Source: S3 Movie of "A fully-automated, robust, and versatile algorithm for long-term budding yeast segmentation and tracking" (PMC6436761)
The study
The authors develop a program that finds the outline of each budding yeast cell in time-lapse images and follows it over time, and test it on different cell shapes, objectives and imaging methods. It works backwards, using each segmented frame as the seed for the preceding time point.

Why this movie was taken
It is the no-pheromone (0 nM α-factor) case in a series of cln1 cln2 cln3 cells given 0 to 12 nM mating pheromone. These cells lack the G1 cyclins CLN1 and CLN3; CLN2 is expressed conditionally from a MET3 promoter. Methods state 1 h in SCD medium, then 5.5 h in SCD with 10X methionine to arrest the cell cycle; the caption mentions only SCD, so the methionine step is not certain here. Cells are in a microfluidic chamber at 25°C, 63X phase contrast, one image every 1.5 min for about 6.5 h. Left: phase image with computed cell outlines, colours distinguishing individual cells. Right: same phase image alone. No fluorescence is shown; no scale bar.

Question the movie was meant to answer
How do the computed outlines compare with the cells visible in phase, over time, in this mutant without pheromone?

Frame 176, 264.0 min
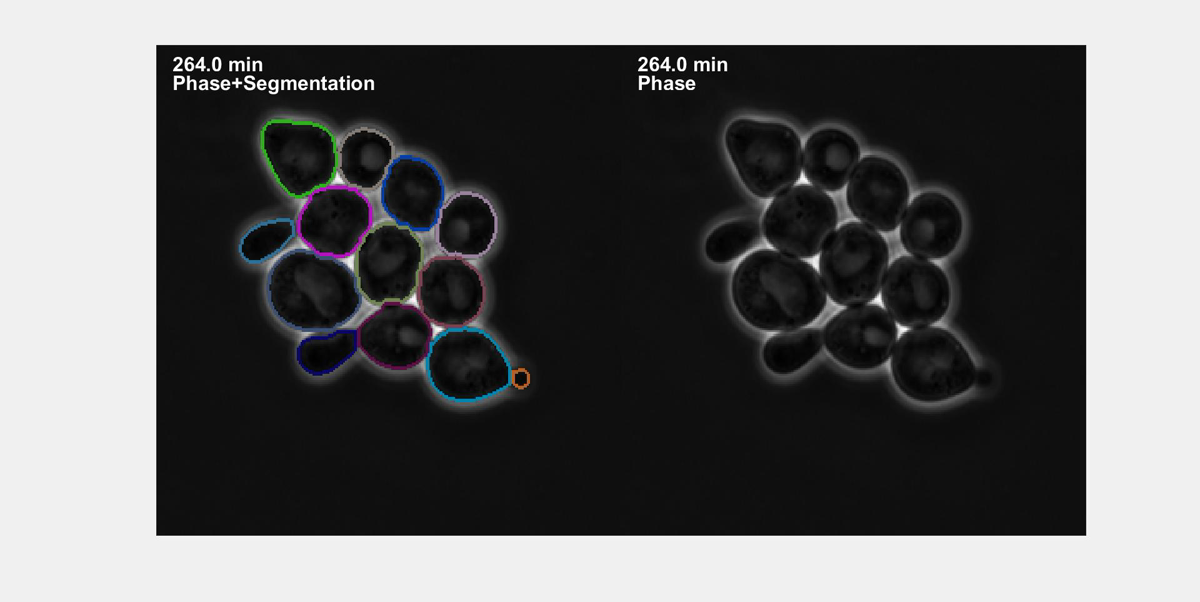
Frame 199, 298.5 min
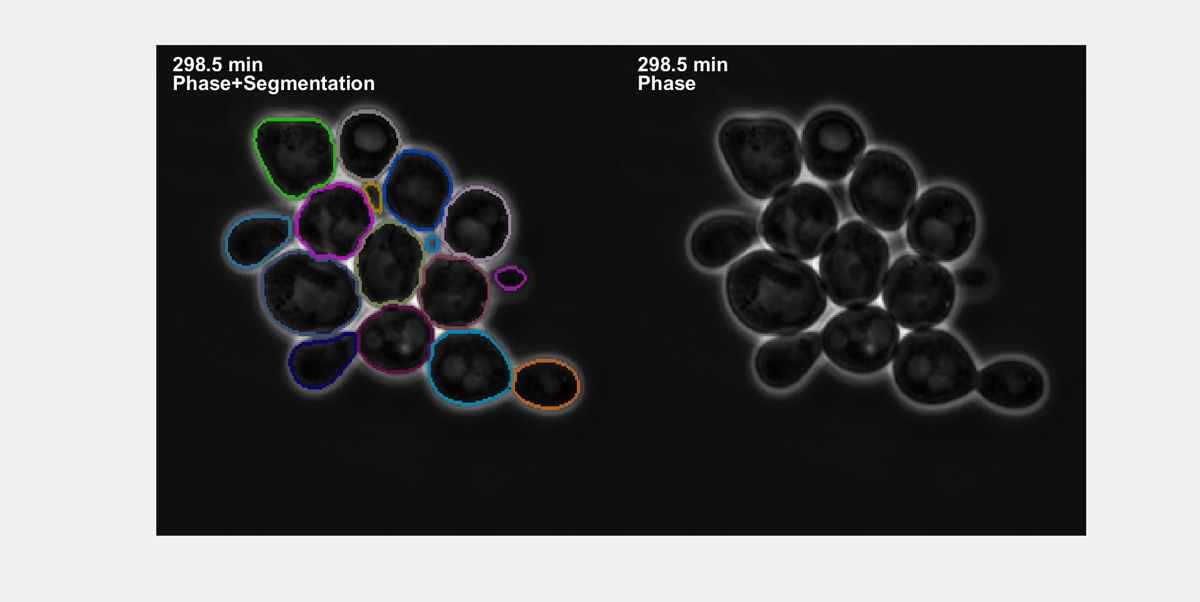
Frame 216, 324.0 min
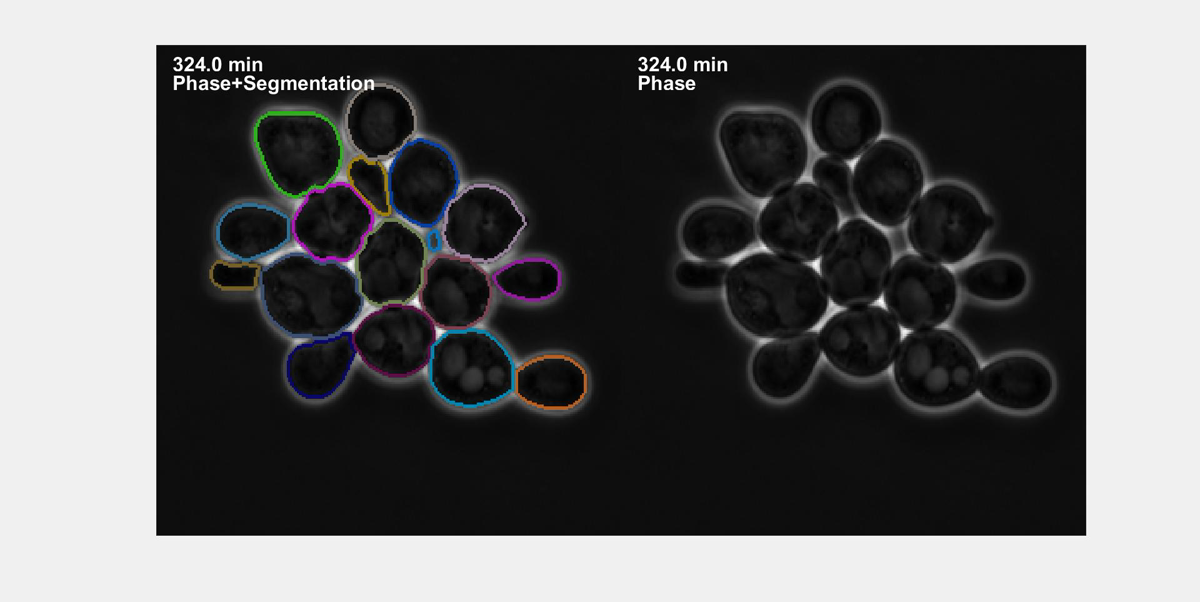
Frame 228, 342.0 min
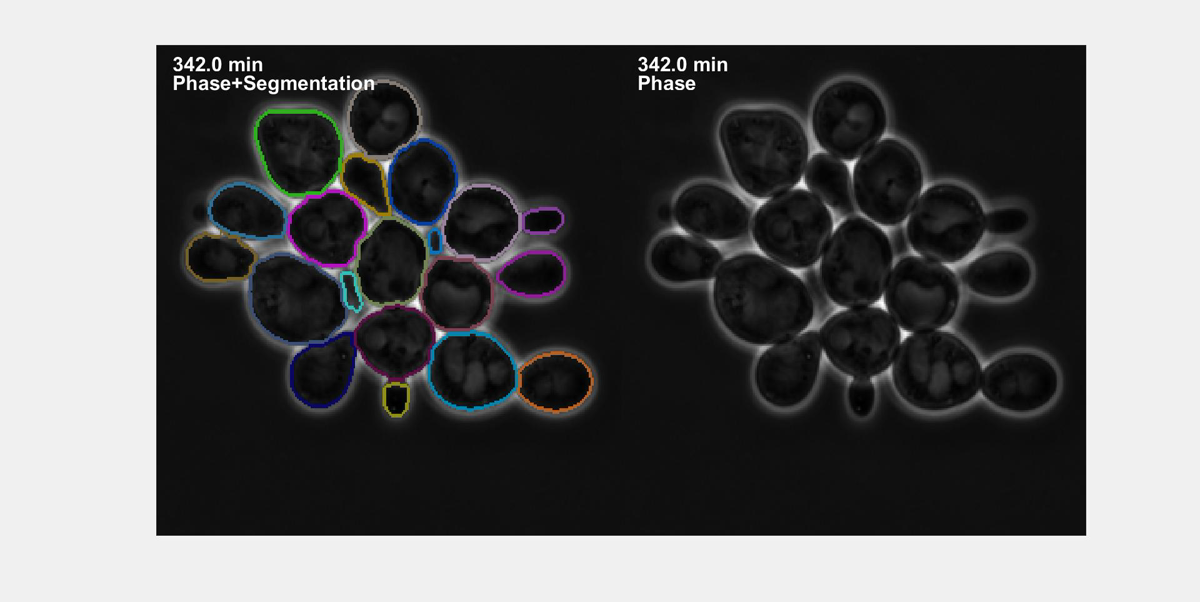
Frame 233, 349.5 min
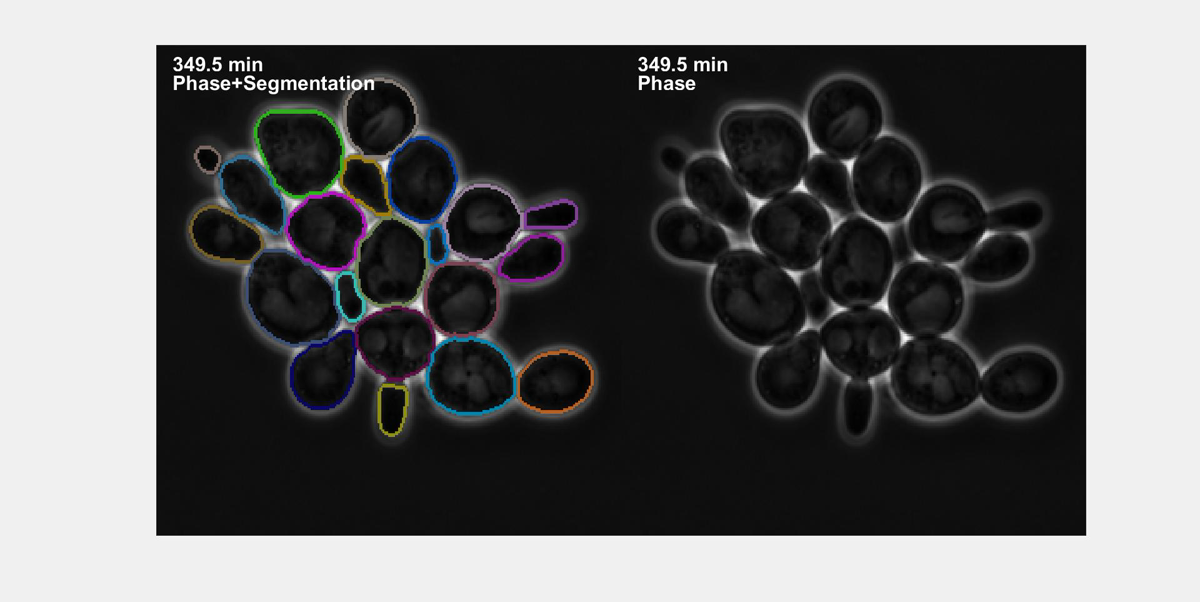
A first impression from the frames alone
After a pause of about 130 min, cycling resumes at near-ordinary speed, including in small newborn daughters. Seen: no clear new bud appears from about 100 to 230 min. Afterwards, the cell left of the lowest buds by 232.5 min and again about 330 min. The lowest buds about 259 min and probably again about 351 min. A bud that emerged about 238 min has its own bud by 345 min, and the teardrop bud from 232.5 min has a probable bud by 369-372 min. These daughters are much smaller than the original cells were when stalled. Inference: Cln2 sitting just below threshold in each cell should give repeated long delays and favour large cells. Prompt second rounds in small cells look more like a shift of the whole system back to a permissive state: methionine falling or never stable, promoter adaptation, a heritable Cln-high state, or Cln2 passed from mother to bud. The pause might also be a transient medium-change stress and not CLN2 shut-off. Established: MET3 is repressed by methionine. Neither methionine nor CLN2 is visible here.

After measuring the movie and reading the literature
Cyclin-poor yeast pause, then resume budding larger
In one colony of yeast whose cell-cycle trigger was meant to be switched off, budding stopped for over two hours while cells kept growing, then at least 7 of 10 cells budded again one after another, and a few of them, with 2 of their daughters, made a further bud about 1.5 to 2 hours later.

The cause of this resumption is untested: no cyclin, Whi5, methionine or division marker is shown, and no switch-only or no-CLN2 control exists. What follows separates what is seen from what is inferred.

In this strain the only G1 cyclin is CLN2 behind a methionine-repressed promoter. Methods state methionine was added after one hour, at zero pheromone too. Cells bud, a second wave buds at about 84-87 min, then budding stops.

The pause is seen and temporary. No bud emerges from about f58 until f155 (232 min). Then at least 7 of 10 cells restart one after another; one large cell does not, and two cannot be scored because central buds have no clear mother. Growth continues in all four cells measured. Neither repeated frames nor brightness jumps explain it.

The further round is seen but is narrower than claimed. Two mothers rebud after about 92 and 96 min; two daughters bud about 99 and 135 min after emerging. Pre-pause values are about 83-87 min, n = 2. Against this, one mother shows no assigned second bud for about 148 min, and one daughter none for about 127 min.

The first reader's size premise fails. Both rebudding daughters bud at about 2,240-3,290 px, larger than the 1,050-1,880 px of established cells entering the pause. They are small only against overgrown cells at restart. A leaky shut-off could explain this: delayed Start, large mothers, daughters born large and budding soon. But size does not order budding. Unbudded cells of 2,947, 3,421 and about 5,000 px coexist with a daughter that budded below 2,510 px, so a single raised threshold is not demonstrated. Medium drift remains a live rival.

Of four other mutant movies, one (12 nM) repeats the pattern: three cells resume while neighbours in the same chamber form mating projections. One of its three late daughters rebuds; another does not in about 160 min, though larger. This weakens inheritance too. At 3, 6 and 9 nM there is little resumption, but pheromone blocks Start. Normal cycling cells show no pause.

The paper does not discuss this in the passages found, yet Fig 10 plots it: births at zero pheromone are flat from about 1.7 to beyond 3.2 h, then climb, in three pooled fields. The nearest opened paper, Charvin 2010, has the same strain type and models leakage-triggered Start, while reporting cells held blocked by methionine; Charvin 2008 also reports tight arrest. What is left as new is small: four intervals after a leaky-looking arrest, useful mainly as a warning to users of these movies.

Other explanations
1) Medium drifting back to permissive, about 23%. For: at least 7 of 10 cells resume, and three 0 nM fields recover in Fig 10. Against: restart spread over about 90-135 min; D1 and some daughters stay unbudded. The lack of a return to the old budding size is weak evidence, given large birth size. 3, 6 and 9 nM chambers are not a clean control, since pheromone blocks Start.
2) Cell-autonomous or heritable Cln-high state, or Cln2 passed to the bud, about 10%. For: daughters of M4 and M1, the two earliest escapers, rebud (2), and D1 does not; S7 cells differ in one chamber. Against: the daughter of the third escaper, D4, does not rebud in about 127 min, and in S7 the earliest escaper's daughter (bud A) does not rebud in about 160 min. Cln2 lasts only minutes.
3) Rebudding without completed division, about 9%. Charvin 2010 saw budded cells rebud when B-type cyclin was blocked; buds here are narrow. Against: 2 daughters bud themselves. Not testable without nuclear or septin markers.
4) Transient medium-change stress, about 7%. Against: growth continues in 4 of 4 cells. No switch-only control.
5) Display or segmentation artefact, under 1%: buds visible in raw phase.

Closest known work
Nearest: PMC2797597 (Charvin 2010; passages opened). Same: cln1,2,3 MET3pr-CLN2 cells in microfluidics, blocked and enlarged in methionine; a model in which CLN2 transcription leakage can trigger Start without input. Differs: release came from deliberate pulses; the passages read do not report spontaneous resumption.
PMC2194624 (Charvin 2008; passages opened): same type of strain; MET3 shuts off in under about 10 min and all cells arrest at 1X Met. This speaks against large leakage in that setup.
PMC13721752 (OPTO-Cln2; passages opened): residual CLN2 (about 25% of wild-type mRNA) in the dark gives long G1 with continued cycling; cyclin-poor cells are larger; arrested cells keep growing. Differs: light control and another cyclin kept.
PMC13651637 and PMC8893695: search summaries only, Cln3-independent Start.
Left as possibly new: only the timing and size of second rounds after spontaneous resumption, in 4 intervals. Searches 24-28, 38, 39 found no open paper describing it.

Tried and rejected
Rejected: that daughters rebud smaller than cells entering the pause (2 of 2 are larger); that growth froze or frames repeat. Not demonstrated on checking: a uniformly raised size threshold, because unbudded daughters exceed the size at which upper-left budded. Failed: area tracking for pale-outlined and interior cells (bright halo gaps also fill), and mother assignment for central buds. The other pheromone movies were not used as a pure medium control, because pheromone itself arrests Start.

